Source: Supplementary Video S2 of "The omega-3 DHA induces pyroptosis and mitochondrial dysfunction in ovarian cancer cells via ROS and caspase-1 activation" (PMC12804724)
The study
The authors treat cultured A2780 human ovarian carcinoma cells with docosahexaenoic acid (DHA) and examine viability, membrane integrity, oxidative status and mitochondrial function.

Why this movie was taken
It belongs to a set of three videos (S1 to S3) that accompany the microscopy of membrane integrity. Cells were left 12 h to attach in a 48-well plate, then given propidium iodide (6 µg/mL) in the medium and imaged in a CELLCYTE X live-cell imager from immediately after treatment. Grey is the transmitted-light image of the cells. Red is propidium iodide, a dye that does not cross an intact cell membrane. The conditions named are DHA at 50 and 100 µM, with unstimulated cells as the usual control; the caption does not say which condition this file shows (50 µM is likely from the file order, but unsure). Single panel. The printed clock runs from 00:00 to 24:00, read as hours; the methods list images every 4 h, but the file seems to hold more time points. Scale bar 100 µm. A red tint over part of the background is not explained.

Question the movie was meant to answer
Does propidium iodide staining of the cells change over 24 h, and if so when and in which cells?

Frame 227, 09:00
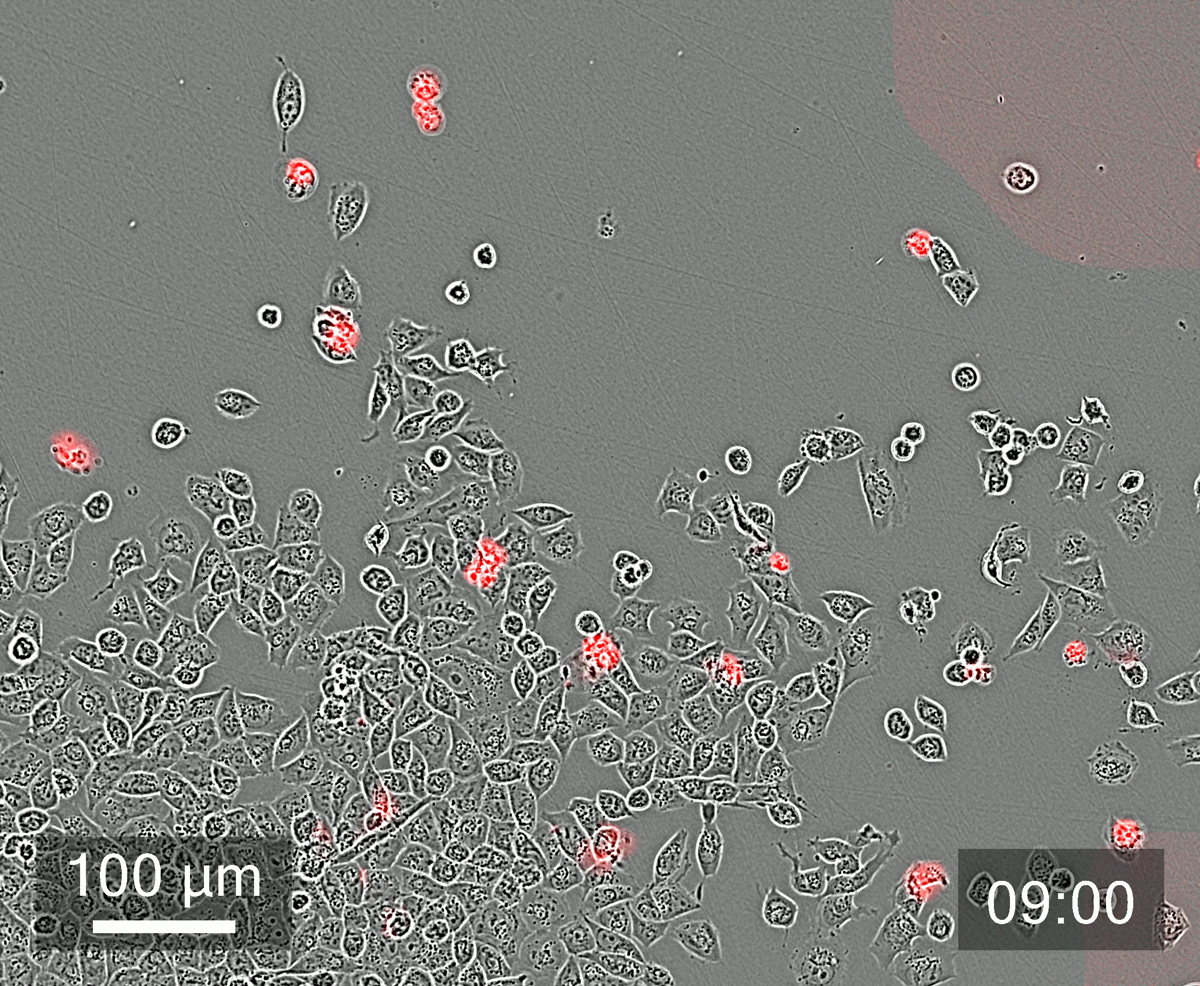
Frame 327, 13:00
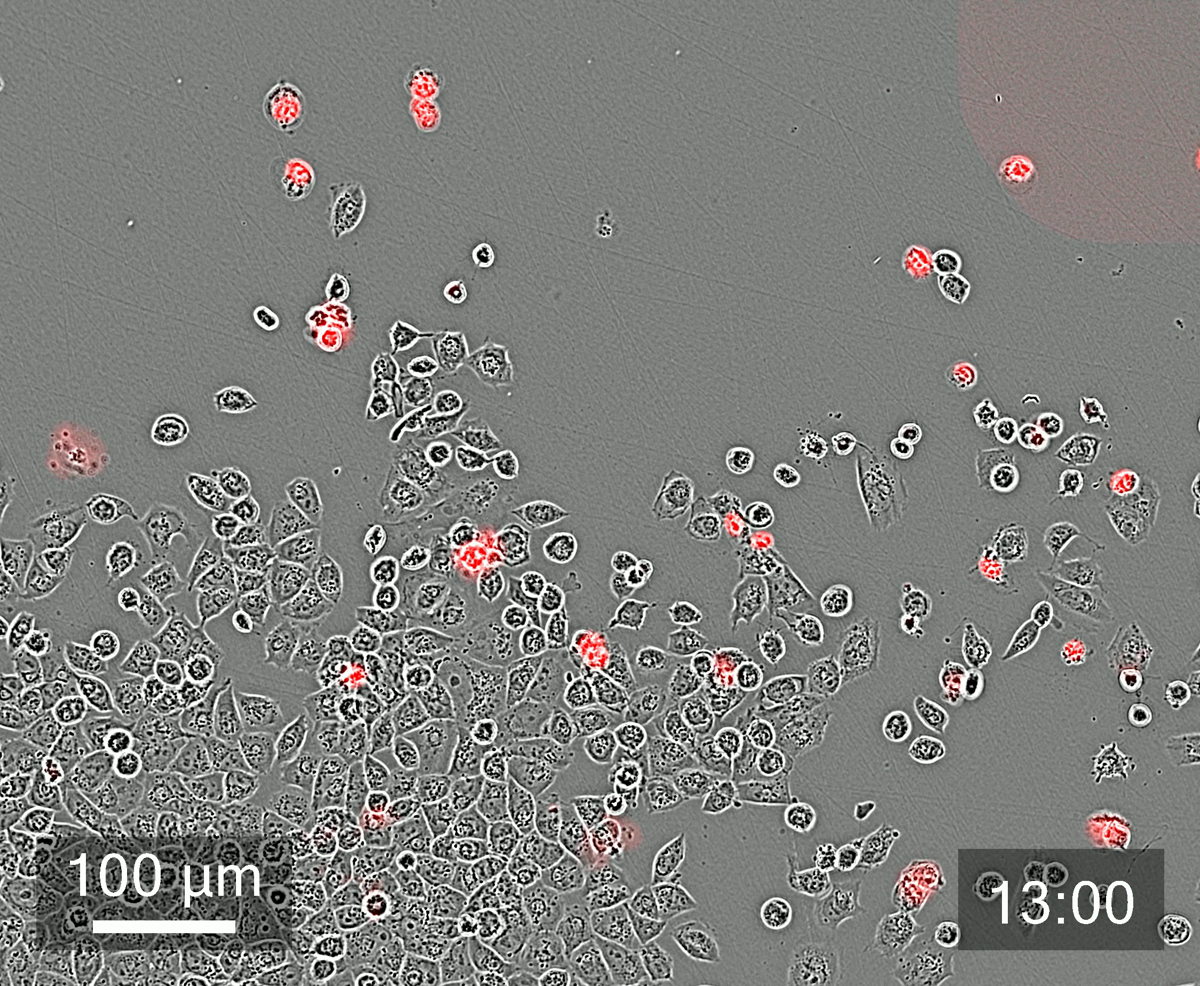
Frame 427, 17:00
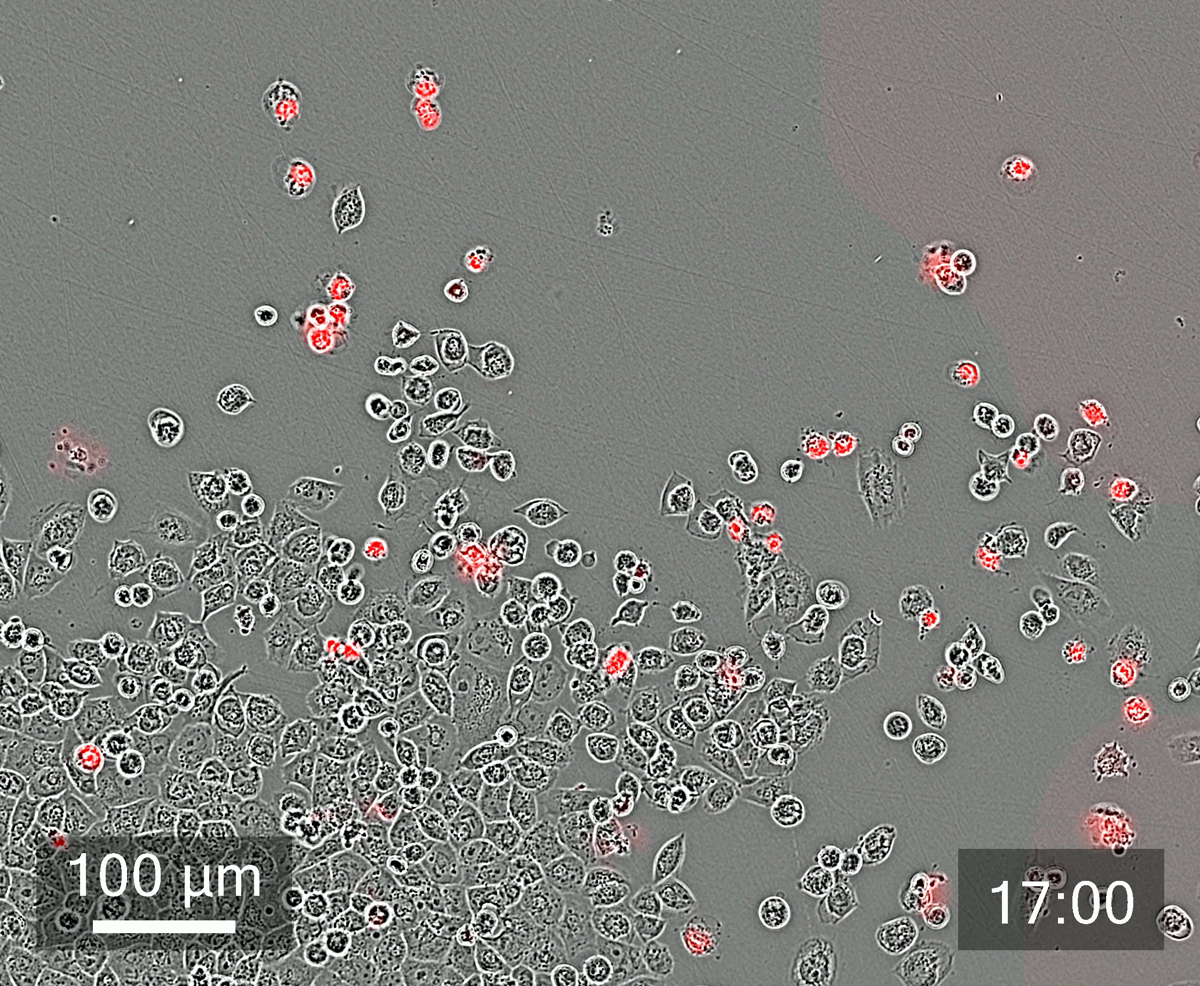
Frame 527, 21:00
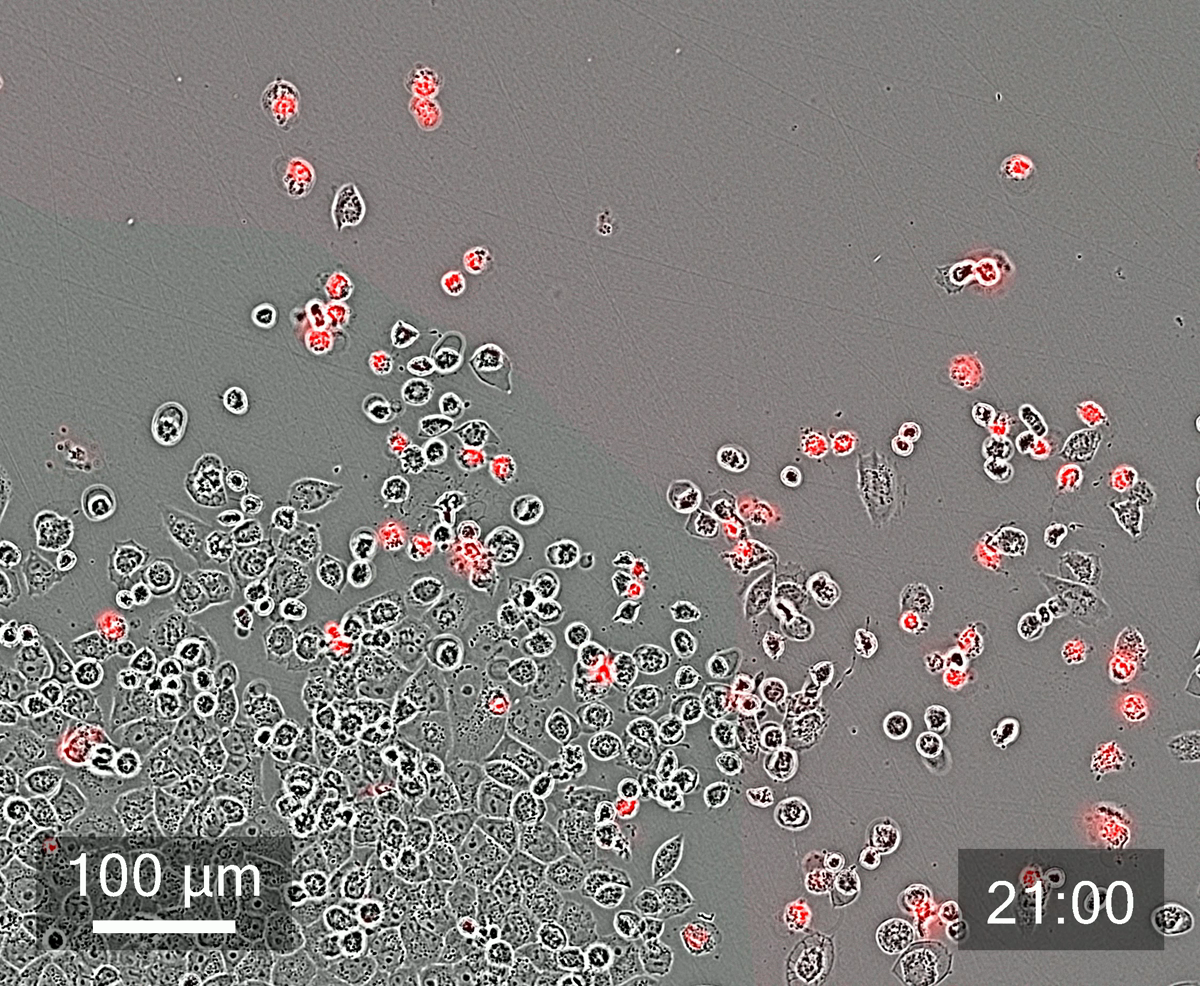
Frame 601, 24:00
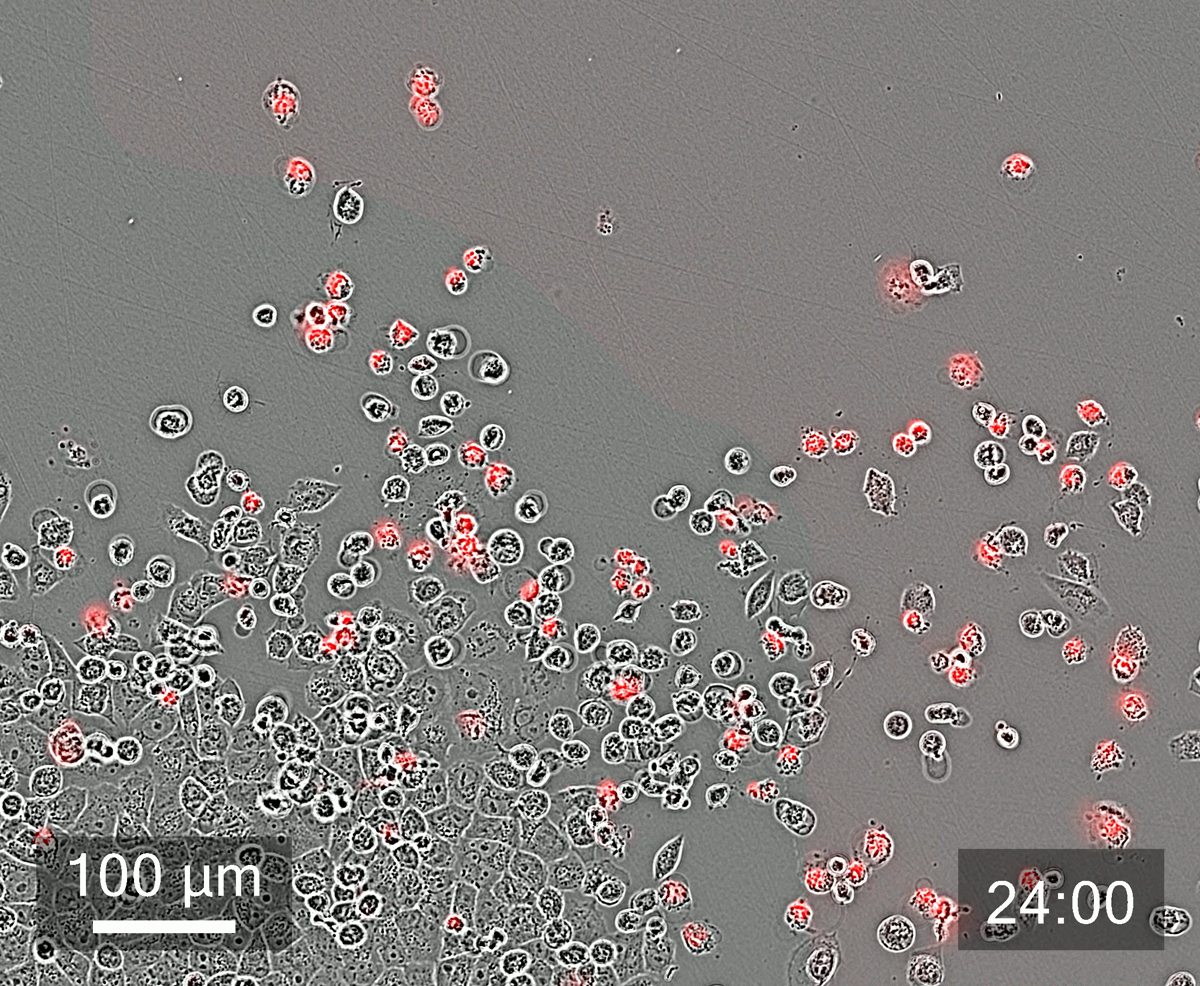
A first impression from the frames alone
Rounding moves inward from the sheet margin and leaves a flat, mostly PI-negative core behind a fairly sharp border. Seen: sparse and marginal A2780 cells contract first, the sheet's upper belt rounds from about 12:00 to 13:00, and at 24:00 a belt of round cells adjoins a flat, low-contrast, mostly PI-negative core. The border looks more like a front than a smooth gradient. Established: high density protects some cells from lipid-peroxidation death. Inference: neighbours may protect each other through junctions, survival signalling or shared antioxidants, crowded cells may each receive less DHA, or lateral support may simply stop weakly adherent cells from rounding. The last would make shape a poor guide to damage in the core.

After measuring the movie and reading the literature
Crowded middle of the cell sheet dies last
In single fields of ovarian cancer cells given the omega-3 fatty acid DHA, sparse and outer cells round up first at the lower dose, and at the higher dose they let in a death dye about 8 hours (median) before the most crowded cells, but whether crowding itself or position in the well causes the delay cannot be separated here.

The first reader described rounding that starts at the loose margin of an A2780 sheet and halts at a sharp border round a flat core. The order is there; the sharp border is not; the cause stays open.

This movie is the 50 µM DHA well; figure 2B identifies S1 as unstimulated and S3 as 100 µM. At 50 µM, round cells were no commoner at the margin at time 0, but about twice as common per occupied area at 12 h (64 outer against 14 deep cells, ratio 2.14). Unstimulated cells did the opposite, with round cells gathering inside the sheet (ratio 0.34 at 12 h). By 24 h the ratio in this movie was 1.34, not distinguishable from 1, the profile was ragged, and round clusters lay inside the supposed core.

The 100 µM movie shows the same order in dye entry. Of the sparsest fifth of cells, 76 of 119 were dye-positive by 6 h and 5 were still negative after 10 h; of the densest fifth, 13 of 112 and 79. The late cells form an island with earlier cells to left, right and above. By eye, core cells round before taking dye, but my ring detector did not show outer-first rounding at this dose. Most core cells do take dye by 18 h, so this is delay rather than survival.

Two measurements limit the interpretation. Density and position are entangled: the density correlation drops from 0.57 to 0.18 once smooth position is removed, and a shift test then gives p=0.12. Within smaller blocks the sign is right in 10 of 11, usually weakly. And an apparent long range of the effect, which I first took as evidence against contact, vanished when counts were equalised. Contact, a shared protective factor and less DHA per cell cannot be ranked here, and uneven dosing remains possible.

The paper does not discuss position. Its 100 µM panels do show the late core as a dark patch; figure 3F and all five supplementary figures give no positions. The nearest opened paper, PMC11555046, shows that sparse breast cancer cells die of ferroptosis while dense cultures release protective lipids. What is left as new is a timed margin-to-core order under DHA within one field per dose. Replicate fields at several seeding densities, then conditioned medium, labelled DHA and ferrostatin, would decide whether neighbours protect each other.

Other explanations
1. Position in the well (uneven DHA delivery, settling, convection): about 25%. For: position accounts for much of the density correlation; y alone gives rho 0.59. Against: island enclosed on three sides; opposite order in S1, though S1 received no DHA and so cannot exclude uneven dosing.
2. Contact or junction protection versus shared factor versus less DHA per crowded cell: forms of the best explanation that these data cannot rank. A check seemed to disfavour contact; a check removed that evidence. 
3. Lateral support alone keeps doomed core cells flat: about 5%. Against: in S3 core cells visibly round by about 8-12 h while PI-negative (by eye, not counted), and PI entry itself is late. It may contribute at 50 µM; not tested there.
4. Cell state differing between margin and core (cycle, spreading, age of attachment), independent of neighbours: about 10%. Not tested.
5. Imaging artefact (focus, tint, scaling): under 5%. Core detail stays sharp and S3 core cells later reach full signal.
6. A propagating death wave: under 5%. S3 half-point moves 237 to 88 µm from 8 to 16 h, about 19 µm/h, with a 230-290 µm transition. Against graded timing alone: residual times of near neighbours still correlate at 0.55 after density and depth, so some local synchrony is unexplained.

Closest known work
Nearest: PMC11555046 (opened). Breast cancer cells die of ferroptosis selectively at low density under selenium limitation, and dense cultures secrete protective monounsaturated lipids, shown by conditioned medium. Same: low density is vulnerable. Differs: no DHA, separate cultures, mechanism tested. 
PMC12373837 (opened): YAP/TAZ-low lung cancer cells secrete BH4 and shield neighbours from RSL3. Differs: agent, coculture.
PMC8717939 (opened): dense liver cancer cells resist RSL3 with less nuclear YAP. Differs: agent, separate densities.
PMC13180983 (opened): DHA 50-100 µM causes lipid peroxidation in colorectal cells, death partly rescued by ferrostatin-1. No density result in the passages returned.
PMC12078387 (opened): DHA ferroptosis kinetics; no match for density or propagation terms.
PMC12804724: source paper.
Wu 2019, Panzilius 2018, Yang 2020 seen only as references in checks.
Left as new: hour-by-hour margin-to-core order within one DHA-treated A2780 field, described but not explained.

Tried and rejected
Withdrawn: the earlier claim that protection acts over 100-200 µm rather than through contact. It rested on a check and failed the equal-count test in a check.
Weakened: local density as an independent predictor (p=0.12 after quadratic position; the dense-block test has 10 of 11 positive, but six of those ten are 0.23 or below).
Rejected methods: bright-halo and texture measures by depth rise in S1 as well, and that depth map treated the picture edge as free; by those measures S3's margin-last, core-first totals are also misleading because PI area saturates with density. Ring detector marks some flat cells at lax thresholds, so three were used. Red-spot counts are inflated in S1 and at time 0 (134 at 0 h, 256 at 16 h in S1). In S3 the ring detector gave no clear outer-first rounding at 1-6 h: it counted fewer rounds near the margin (0.3 at 0-25 µm versus 4.1 beyond 260 µm at 6 h), partly because PI-filled cells fail the template; so rounding order is not confirmed at 100 µM, only PI order. Logistic fits at 4-6 h are too broad to use. A check was a syntax error.
Cannot be run: more fields, seeding densities, conditioned medium, labelled DHA, ferrostatin.

